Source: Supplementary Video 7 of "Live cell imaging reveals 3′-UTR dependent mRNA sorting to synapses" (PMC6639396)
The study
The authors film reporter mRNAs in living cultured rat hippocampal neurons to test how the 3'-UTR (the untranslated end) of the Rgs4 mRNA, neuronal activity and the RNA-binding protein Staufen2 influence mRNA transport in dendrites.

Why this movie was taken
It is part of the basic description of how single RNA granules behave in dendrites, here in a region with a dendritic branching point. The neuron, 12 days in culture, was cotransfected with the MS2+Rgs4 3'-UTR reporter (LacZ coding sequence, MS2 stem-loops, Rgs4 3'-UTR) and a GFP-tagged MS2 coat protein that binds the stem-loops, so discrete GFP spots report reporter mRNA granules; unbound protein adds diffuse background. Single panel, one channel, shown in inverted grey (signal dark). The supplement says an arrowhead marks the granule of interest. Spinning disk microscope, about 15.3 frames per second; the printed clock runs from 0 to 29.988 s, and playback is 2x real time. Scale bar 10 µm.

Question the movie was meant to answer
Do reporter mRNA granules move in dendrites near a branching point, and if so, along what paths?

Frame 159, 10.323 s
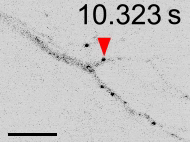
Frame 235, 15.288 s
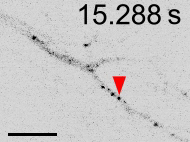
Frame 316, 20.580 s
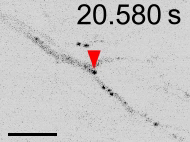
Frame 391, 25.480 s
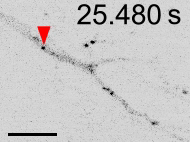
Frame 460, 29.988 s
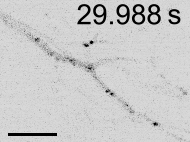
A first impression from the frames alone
One granule crosses the same fork twice and takes different exits, with a reversal between. The marked granule goes from the thin branch near the fork into the longer daughter (about 11.5 s), reverses there (about 15.9 s), returns through the fork (about 20.8 to 22 s) and runs along the parent. It stops at neither crossing. Going from one daughter to the other changes inward into outward travel within one run, which microtubules linking the two daughters could allow without a motor switch (inference). The different second exit shows that the fork does not fix a single path. It could reflect sampling of branches, chance, or the particular microtubule being followed.

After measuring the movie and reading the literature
One mRNA granule visits all three dendrite arms
In one filmed rat neuron, a spot of labelled reporter mRNA ran from a side branch through a dendritic fork into a second branch, turned round 10 µm further on, and ran back through the same fork into the parent dendrite without a visible stop at the fork either time.

Some tests this claim needs cannot be run here: microtubule orientation, depth, single-spot bleaching, many forks, and a reporter lacking the Rgs4 3'-UTR. What follows is one granule, two crossings, one fork, one neuron.

The motion is real. The spot comes into focus on the thin arm about 4 µm from the fork, rounds the fork's inner corner at 3.0 µm/s and enters the longer daughter. It passes two resident spots, slows to about 1 µm/s and turns 10.0 µm beyond the fork at about 15.5-16.7 s. It returns, crosses the fork at 2.2 µm/s, this time through its centre, and continues up the parent at 2.6 µm/s. At neither crossing did it stay within 0.3 µm for longer than 0.20 s. Drift and repeated frames are excluded.

Several measurements count against single identity. The spot merges with each resident for 0.39-0.72 s; its speed falls at both residents on the way out and rises at the second on the way back; the first resident loses 19% of its signal at the first pass. Saturated pixels prevent a brightness test. The residents stay in place and the spot never stalls long, so I keep one granule as likely, with a swap at about 10%. An overlying neurite exists in this field, but one thread cannot explain a spot that shares the daughter arm on both passages and otherwise uses two different arms.

The interpretation is partly supported. The two crossings began in different arms, so 'different exits' is not one choice made twice; the granule merely did not retrace its path. A fainter granule from the thin arm to the parent scores 27.7 against 9.5 for the opposite direction and 18.5 for the daughter alternative. So the thin arm fed two exits, one granule each. Cause is untested: a microtubule joining the sisters, a track or motor switch, or chance. Mixed-polarity bundles in dendrites and reversal without directional memory make ordinary bidirectional transport sufficient.

The source already reports the essence: granules 'reversed direction at dendritic branch points to move between different segments', citing this movie. Fig. 1, Fig. 2, Supplementary Fig. 1 and the movie description add no fork track. What is left is detail: order of arms, no visible stop, a turn 10 µm from the fork. None of the five other movies opened tests it. Literature searches reach only titles and abstracts of open papers, so absence there is weak. A real but small and largely reported finding.

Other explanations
1. Identity swap at a resident (about 10%). For: overlaps of 0.39-0.72 s, speed changes at residents outward and at R2 inward, R1 signal drop of 19%. Against: residents keep their places, the spot is separate and moving on both sides, no long stall, and the inward pass of R1 shows little change (2.47 to 2.28). A swap would leave two single crossings by two granules.
2. Overlying neurite (about 4%). For: one exists here; a bright granule on the parent's line at frames 203-265 continues in a separate process above the fork. Against: the marked spot shares the daughter arm on both passages but uses different other arms, which one overlying thread cannot give.
3. Drift, splice or repeated frames: excluded.
4. Arrowhead misleading the eye: excluded; the dark spot is visible under it and in kymographs.
5. Directed search among branches: cannot tell from one granule.

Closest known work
PMC6639396 (source, opened in passages): nearest; same granule, same movie, same conclusion that granules move between segments. Left over: order of arms, kinetics at the fork, turn 10 µm away.
PMC5783941 (opened, passages): beta-actin mRNPs in hippocampal dendrites run both ways on microtubules, mean 1.25 µm/s, no directional memory across rests; no branch routing in the passages returned.
PMC10946522 (opened; no match for branch, junction, bifurcat): beta-actin and Arc mRNP statistics, no fork analysis found.
PMC5746200 (opened, passages): mixed-polarity dendritic microtubule bundles, which permit reversal; no RNA granules, no daughter-to-daughter tracks in the passages read.
PMC5940173 (abstract only): steering of growing microtubules at fly dendrite branch points.

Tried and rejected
Free 2D tracking: captured by resident R2 after about frame 213. Leg 1 fork speed of 4.86 µm/s: artefact of forcing the path through the fork centre; replaced by 3.0 µm/s. First-crossing 0.33 s stay in a check replaced by 0.20 s in a check. Leg 2 path after about frame 418 jumps to another granule. Path score for the faint granule gave 20-30 in other windows too; replaced by straight-line test with null. My earlier statement that R1 is passed without a kink is withdrawn: outward speed fell there. Brightness as identity test: weakened by saturation. Fission at frames 412-418, where two faint streaks diverge: not claimed, focus is lost there.

